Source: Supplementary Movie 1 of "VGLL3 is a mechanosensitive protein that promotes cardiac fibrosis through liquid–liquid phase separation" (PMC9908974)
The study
The authors study VGLL3, a transcription cofactor, in the myofibroblasts that deposit collagen in fibrotic tissue. They ask where the protein sits in the cell, what it binds and how it behaves there, partly by expressing tagged versions in cell lines.

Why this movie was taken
It is a fluorescence recovery after photobleaching (FRAP) test in a live NIH3T3 mouse fibroblast overexpressing wild-type VGLL3 fused to EGFP (green). The bright spots are EGFP-VGLL3 puncta, which the paper describes as nuclear. Bleaching used a 488 nm laser at full power (150 consecutive irradiations); confocal images were then taken every 1 s for 90 s. There is one panel. The first frame is labelled "Pre-bleach" and the last "90 s". In the last frame a dashed box surrounds one punctum, presumably the bleached one, and the top-right inset appears to enlarge it. Some frames are repeated, so use the printed clock. Scale bar 10 µm.

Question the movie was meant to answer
What happens to the EGFP-VGLL3 signal at a punctum after it is bleached, and over what time?

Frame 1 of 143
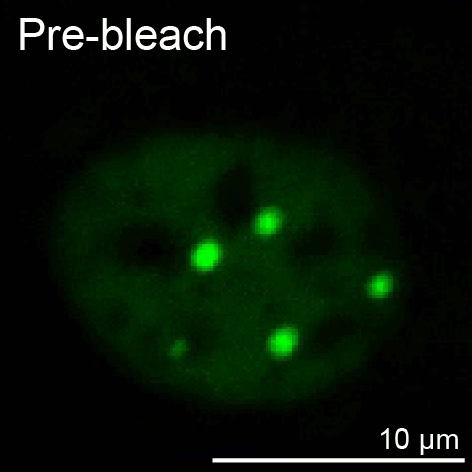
EGFP-VGLL3 in this living fibroblast is split between two nuclear pools: a dilute one spread through the nucleoplasm and a concentrated one packed into a few compact bodies. The dim oval, about 14 by 11 µm, is the nucleus, outlined by the diffuse protein, while the surrounding cytoplasm shows almost no signal, so the fusion protein is strongly nuclear. Four bright, rounded puncta, each roughly 1 µm across, and a fainter fifth stand well above that background. The nucleoplasmic pool also leaves several darker patches, probably nucleoli or dense mouse heterochromatin that holds little VGLL3; no marker here tells them apart.

VGLL3 has no known DNA-binding domain of its own; other work shows that Vestigial-like proteins act on genes through TEAD transcription factors. Puncta could be liquid-like condensates, solid aggregates encouraged by overexpression, or clusters held on binding partners, and their round shape alone cannot decide.

The bleach will destroy EGFP fluorescence in one punctum without necessarily removing the protein. Any return of signal would then require unbleached molecules to enter from the nucleoplasm, so its speed and extent report exchange. For now the system is undisturbed, and this frame sets the baseline, with the unbleached puncta serving as internal controls.

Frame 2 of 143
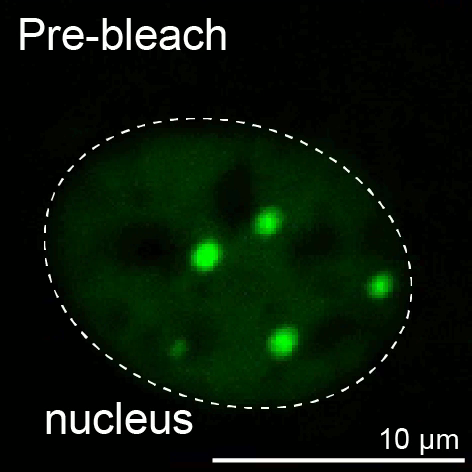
EGFP-VGLL3 has not visibly redistributed: all five puncta and the dilute nucleoplasmic pool look identical, down to the fine grain. This is probably the same pre-bleach image shown again with labels added, so it cannot show whether the puncta are stable or already exchanging molecules with their surroundings.

The authors' outline does support the earlier reading that the dim oval is the nucleus. Every punctum lies inside it, including one close to the nuclear edge, and the diffuse pool fills the same compartment. Each punctum therefore sits in a surrounding supply of fluorescent VGLL3 that could refill it after bleaching if its molecules are mobile. That supply is much dimmer per unit area than the puncta, but it occupies a far larger volume.

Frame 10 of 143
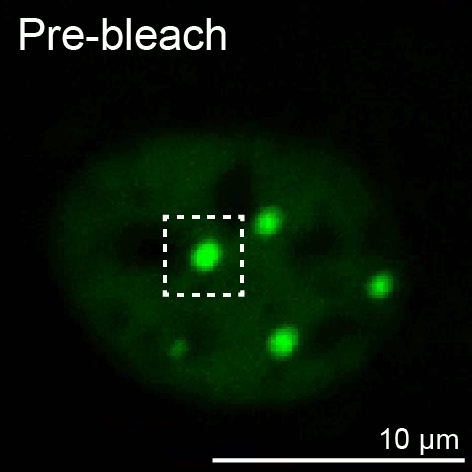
EGFP-VGLL3 is still in its undisturbed state: the puncta and the nucleoplasmic pool match the earlier frames, so this is probably the same pre-bleach image and says nothing new about movement. What is new is the choice of punctum, one of the brightest, lying well inside the nucleus beside a VGLL3-poor patch.

This punctum is about 1.2 µm across and the box about 3 µm, so the box probably marks the area to be enlarged rather than the exact bleached spot. The difference matters. If the whole punctum is bleached, signal can return only as fluorescent VGLL3 enters from the nucleoplasm; if only part is bleached, mixing inside the punctum could contribute too. VGLL3 can reach it from most sides, though perhaps less from the dark patch. The punctum's core looks uniformly bright and may be saturated, so its true starting VGLL3 level could be underestimated by eye.

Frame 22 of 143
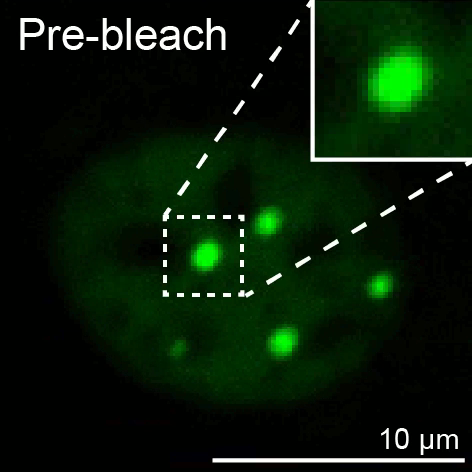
EGFP-VGLL3 has not visibly moved: the clock still reads "Pre-bleach", and the puncta and nucleoplasmic pool match the earlier frames, so this is still the baseline. The enlargement supports the earlier reading that the box marks the region to be magnified, not the bleached area itself.

At this scale the chosen punctum is a single compact, slightly oval body with no visible hollow centre, lobes or satellites. VGLL3 therefore appears to fill it rather than coat a shell, although the flat, probably saturated core could hide internal structure. The signal falls to nucleoplasmic level over a few tenths of a micrometre, close to what optical blur alone would give, so the true boundary may be sharper. Dilute VGLL3 reaches the punctum's edge and is sparser toward the neighbouring dark patch. None of this separates a liquid-like condensate from a solid aggregate or a bound cluster; that needs the recovery after bleaching.

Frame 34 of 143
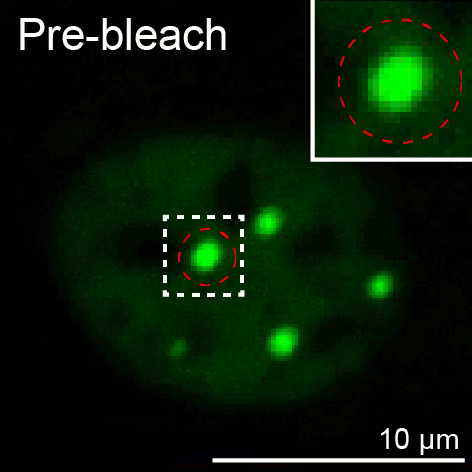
EGFP-VGLL3 is still at its undisturbed baseline: the clock still reads "Pre-bleach", and neither the puncta nor the nucleoplasmic pool has changed. The new dashed circle is probably the bleach target. It is about 2.3 µm across, so it encloses the whole 1.2 µm punctum plus a rim of nucleoplasm.

If so, the earlier possibility of bleaching only part of the punctum becomes unlikely. Mixing inside the body could then restore little signal, and fluorescent VGLL3 would have to come from outside the circle, first crossing the bleached rim and then entering the punctum. Recovery of the rim would show how fast VGLL3 travels through the nucleoplasm, and any further delay in the punctum would reflect entry, release or retention there. A delay alone would not prove tight binding, because a concentrated body needs many molecules to refill and travel through the dilute pool can itself set the pace (PMC13645380).

The nearest neighbouring punctum lies about 1 µm beyond the circle, so it can serve as a control, though stray laser light could dim it slightly.

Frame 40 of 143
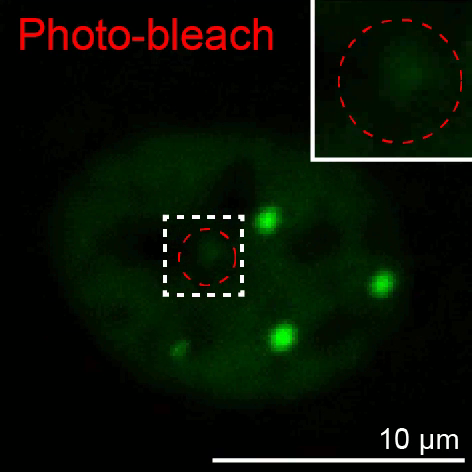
The bleach has switched off nearly all the EGFP in the targeted punctum. Its VGLL3 is probably still there but dark, because bleaching destroys the fluorophore and a physical loss would be expected to disturb the neighbours too. The other four puncta persist, including the nearest, which loses only a few percent of its core brightness, so the near-total loss is local and the circle was indeed the bleach target.

A faint glow about the size of the punctum remains, roughly a tenth of its former excess over the nucleoplasm. It could be incompletely bleached EGFP-VGLL3 or the first unbleached molecules already entering during the laser pulses; one image cannot separate these. The glow lies about 0.3 µm from the old centre, and the other puncta have shifted by up to 0.2 µm, so the nuclear contents have probably moved a little.

The bleach also costs the nucleus about 15% of its total signal, mostly from the nucleoplasm. The loss is graded: the rim falls to less than half, nucleoplasm 3 µm away by about a fifth, and the far side by about a tenth. Mobile VGLL3 probably passed through the beam during the repeated pulses, carrying the loss outward, though scattered or out-of-focus laser light could contribute. The pool that must refill the punctum is therefore already reduced.

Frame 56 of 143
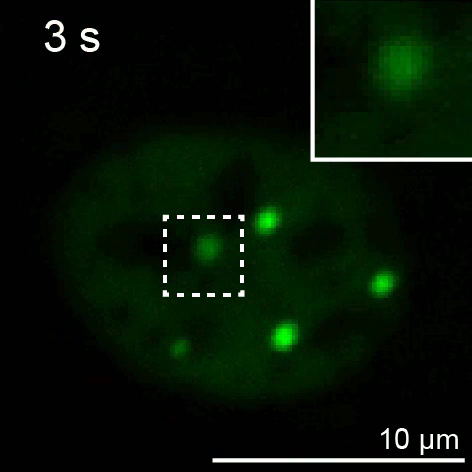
Fluorescent VGLL3 is rapidly re-entering the bleached punctum. The rise is already visible at 1 s, and by 3 s the punctum has regained roughly a third of its pre-bleach excess over the nucleoplasm, though it remains well below its bright neighbours. The signal returns at about the original size and place, so the punctum's structure or binding sites probably survived the bleach, and bleached molecules are probably leaving as bright ones arrive. A fully immobile, solid aggregate is now unlikely, although fast exchange on bound partners remains as plausible as a liquid-like condensate. Some spontaneous EGFP recovery could contribute; nuclei bleached in full, with no bright supply left, regained 6.5–16% in one GFP-histone study (PMC4169462).

The nucleoplasm around the punctum is refilling at the same time but is not yet even: the bleached rim has made up about half to two-thirds of its deficit, while distant nucleoplasm stays level or falls slightly. This makes the dilute pool the likely main source, and travel through it probably limits part of this early return. The neighbouring puncta show no clear matching loss. VGLL3 fills the punctum without a visible bright rim, but at this size blur could hide inward spread.

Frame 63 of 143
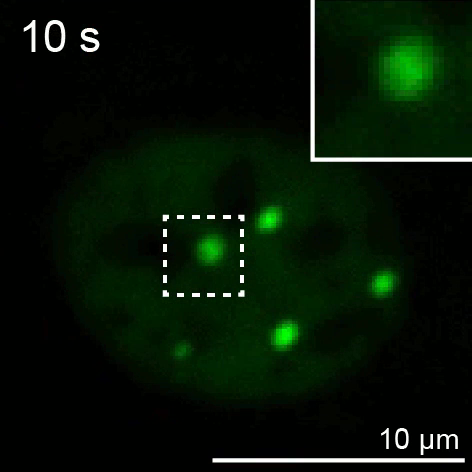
Fluorescent VGLL3 keeps flowing into the bleached punctum, but the gain per second is about half of what it was at first. The punctum brightens steadily from 3 to 10 s and now approaches the dimmest of its bright neighbours, at the nuclear edge, while remaining well below the brightest. This slowing is expected as bright molecules replace dark ones and some of those entering begin to leave again.

The surrounding nucleoplasm has also kept refilling and is only now close to level, so travel through the dilute pool probably limited much of the return so far. The punctum still lags that rim, which leaves room for a second limit: release from binding partners, crossing the boundary or the punctum's large capacity. VGLL3 returns with no visible fusion or arriving fragment, which favours molecule-by-molecule exchange. The rise is now far larger than the 6.5–16% return reported for GFP switching back on by itself (PMC4169462), so that is an unlikely main cause.

The three bright unbleached puncta have lost about 5–9% since the bleach, as expected if they too are taking in dark molecules, though focus or imaging bleach could contribute. Much of the VGLL3 here is therefore mobile. Liquid-like condensation and rapid turnover on bound partners both still fit.

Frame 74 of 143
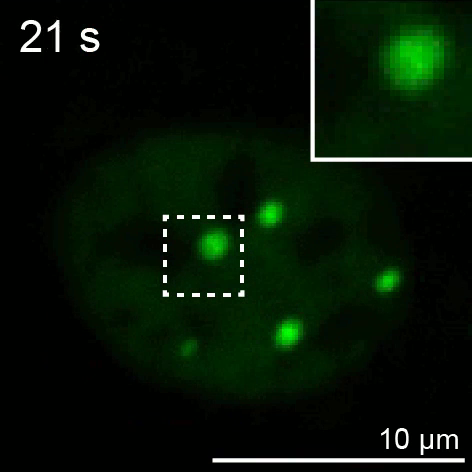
Fluorescent VGLL3 is still entering the bleached punctum, but its net gain is now much slower, probably because more of the arriving bright molecules are matched by bright ones leaving. From 10 to 21 s the core brightens by about 15%, much less than in the first 10 s, so most of the visible return took several seconds. The nucleoplasm around it has almost stopped changing, so the continuing rise probably reflects slower exchange at or inside the punctum. It is again an evenly filled, round body close to its pre-bleach size, yet its core stays dimmer than the brightest neighbour.

That gap need not mean a trapped fraction. The bleach permanently removed part of the nucleus's limited fluorescent VGLL3, so even fully mobile protein would level off below its starting brightness. Shared exchange should also dim the unbleached puncta, and the three bright ones have indeed lost about 8–13% since the bleach, well beyond their flicker. A small focus change or imaging bleach could add to this loss.

All five puncta shift by roughly 0.1–0.3 µm in broadly the same direction, so the nucleus probably drifts or turns slightly, carrying them along. None fuse or split, leaving liquid-like behaviour untested.

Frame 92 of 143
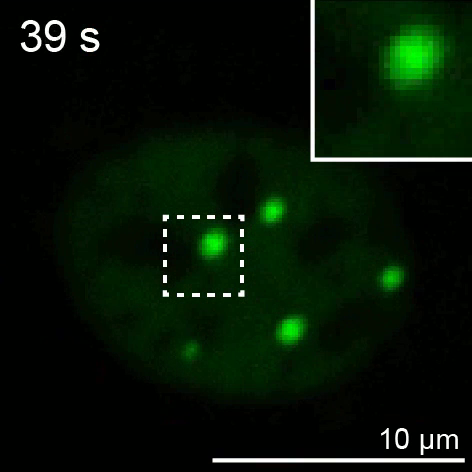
The bleached punctum is still gaining fluorescent VGLL3, but slowly. Between 21 and 39 s its core brightens gradually by nearly a fifth, passing the nearest neighbour and reaching the level of the brightest one, without growing. This keeps favouring replacement of dark molecules by bright ones over accumulation of new material.

A fast early return followed by this slow tail suggests more than one rate. The early phase partly followed the refilling of the nucleoplasm, but that pool has been nearly level since about 10 s, so the tail probably has another cause. Some VGLL3 may be held longer by binding partners, or the neighbouring puncta may be slowly releasing bright molecules that reach this one through the nucleoplasm. The outermost neighbour and the large lower one do dim by another 4–6%, which fits such sharing, although a small focus change could contribute; imaging bleach is probably minor, since the nucleoplasm barely fades. Most VGLL3 here is therefore probably mobile, though display saturation hides whether recovery is complete.

The other puncta shift by 0.1–0.2 µm around the nearly stationary bleached one, so the nucleus probably turned slightly. They neither meet nor fuse.

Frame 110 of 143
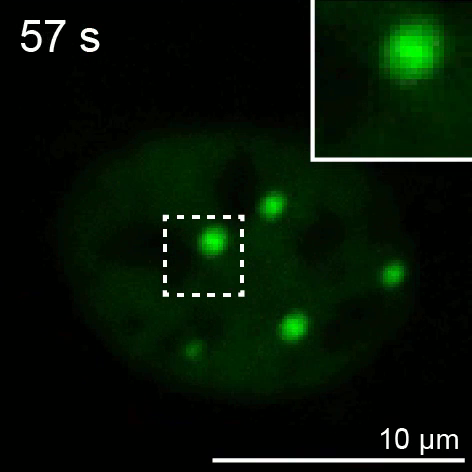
EGFP-VGLL3 in the bleached punctum is now close to a steady state in which bright molecules enter and leave at similar rates. From 39 to 57 s any further gain is barely larger than frame-to-frame flicker, and the body stays rounded and has become the brightest core in the nucleus. Most of the visible return therefore came within the first 10–20 s, with a small slow tail. Saturation could still hide a minor gain or a retained fraction.

The unbleached bodies are not all steady: the outermost and the large lower one each lose a further 4–5%, while the nearest hardly changes. They are probably still exchanging bright VGLL3 for dark, because the nucleoplasm itself fades by less than 1%, which makes imaging bleach a small contributor; a slight tilt or focus shift could explain some of it.

All five puncta shift by 0.1–0.2 µm, yet the distances between them change by only about 0.1 µm or less, so the nucleus probably drifts and turns nearly as a unit. The bodies hold their places, probably limited by surrounding chromatin or anchored to it, while VGLL3 molecules pass through them. Such anchoring fits either a condensate or a cluster of binding sites, and no fusion occurs to help choose between them.

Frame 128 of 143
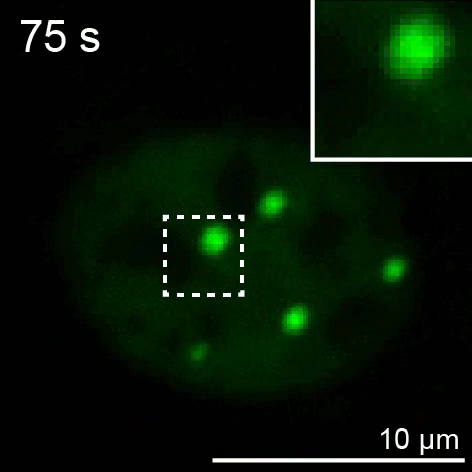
VGLL3 exchange at the bleached punctum is holding near steady state. From 57 to 75 s its brightness changes no more than the flicker between images, and it stays rounded, about 1.2 µm across and at least as bright as its strongest neighbours. Fluorescent molecules are probably still entering and leaving, but balanced traffic is invisible here.

The bodies themselves move less uniformly than before. The large lower neighbour makes a step of about 0.2–0.3 µm between 66 and 69 s, toward the bleached and nearest puncta, while those two barely move. Their separations shrink by about 0.2 µm, so my description of the nucleus moving as a unit does not hold for this interval. Local chromatin movement or slight nuclear deformation could carry that body; in other nuclei, chromatin-linked sites jiggle over similar distances. It also looks slightly smaller and more oval, but a focus shift could explain that. The puncta remain far apart, so fusion is still untested.

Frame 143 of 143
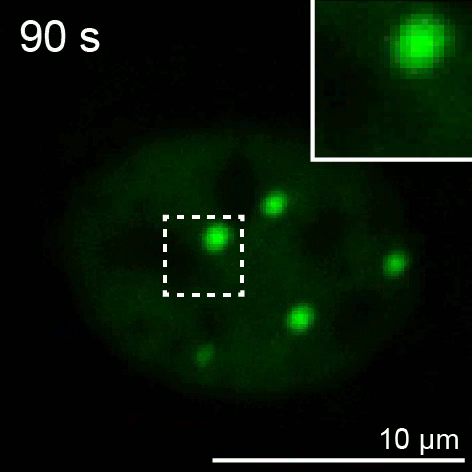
VGLL3 exchange at the bleached punctum stays at steady state to the end: from 75 to 90 s its brightness only flickers, and it remains a rounded body, once more the brightest of the five, as it was before the bleach. Most of the signal returned within 10–20 s and a slow tail ran to about 40 s, so most VGLL3 there is mobile, probably trading places with the nucleoplasmic pool.

Its integrated signal levels off at roughly four-fifths of the pre-bleach value. The nucleoplasm and the three bright unbleached puncta have ended at a similar 73–82% of theirs, so the shortfall is probably shared loss of fluorophore, mostly from the bleach, rather than VGLL3 stuck in this body. Saturation of the pre-bleach core could still hide a small retained fraction.

The outermost punctum and the two lower ones move about 0.2 µm while the bleached punctum and its nearest neighbour move about 0.1 µm. Their directions fit a turn of the nucleus by one or two degrees, with little deformation. The bodies thus keep their places while their molecules turn over, which could let them hold VGLL3 concentrated yet adjust quickly to its supply.

This rules out a largely frozen aggregate. It does not separate a liquid-like condensate from fast-exchanging binding sites; that needs fusion or partial-bleach evidence (PMC9758202).

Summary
EGFP-VGLL3 in this fibroblast nucleus occupies a dilute nucleoplasmic pool and five compact puncta, and molecules exchange between a punctum and its surroundings. Before the bleach, the target was a filled, rounded body about 1.2 µm across. At 0 s the bleach left it nearly dark while the other four persisted, but it also cost the nucleus about 15% of its total signal, in a gradient spreading out from the target. By 3 s fluorescent VGLL3 was clearly back at the same site and size. It rose quickly until about 10 s, while the nearby nucleoplasm was also refilling, more slowly to about 40 s, and then levelled off until 90 s. The three bright unbleached puncta meanwhile dimmed gradually, which suggests that they draw on the same depleted pool. No punctum was seen to fuse with the target or deliver a fragment, so individual molecules probably entered from the nucleoplasm as bleached ones left. The body therefore persists while its contents turn over. Because binding partners can be held and released in the same way, exchange alone does not show that the body is liquid (PMC9758202). The puncta also shifted by about 0.8–1.2 µm over the movie, carried by nuclear and probably chromatin movement.

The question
Signal at the bleached punctum returns quickly and extensively: from nearly dark (frame 40, 0 s) to clearly visible at 3 s (frame 56), half of the eventual core gain by about 6 s, near the dimmest of its bright neighbours by 10 s (frame 63), with slower gain to 39 s (frames 74 and 92) and a plateau to 90 s (frames 110–143). The movie answers this clearly for the course of recovery, but less firmly for its extent. At the plateau the punctum holds roughly four-fifths of its pre-bleach integrated signal. The nucleoplasm and the three bright unbleached puncta end at a similar 73–82% of theirs, so recovery is probably nearly complete relative to the fluorescent VGLL3 still available. The saturated pre-bleach core and possible focus change prevent an exact mobile fraction. The early pace partly reflects travel through the bleached nucleoplasm, so the 6 s half-time is not a pure residence time. This is one punctum in one overexpressing cell, and condensate versus bound cluster remains open.

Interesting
First, the arrangement of puncta shears slightly. From pre-bleach to 90 s the faint punctum's distance from the bleached one grows from about 3.9 to 4.7 µm, and it also moves away from the nearest neighbour, yet it keeps its distance from the outermost and large lower puncta. A VGLL3-poor patch beside it moves along with it, so it probably rides on its local nuclear surroundings. Uneven rotation, nuclear tilt or chromatin movement could explain it; I am confident of the shift, not the cause. Three-dimensional tracking with labelled chromatin would test this.

Second, the bright unbleached puncta lose signal over tens of seconds, the outermost by about a fifth, while the nucleoplasm fades only a few percent after the bleach. Gradual replacement of bright by dark molecules would produce this, and would show that every bright body exchanges. Confidence is moderate, because the faint punctum brightens slightly, so tilt or focus also plays a part. Following all puncta in three dimensions, with an unbleached cell as control, would decide.

Third, several puncta lie near VGLL3-poor patches, including the bleached one. They might associate with nucleoli or heterochromatin, or this could be chance; confidence is low. DNA and nucleolar markers, with distances compared to random placement across many nuclei, would decide.

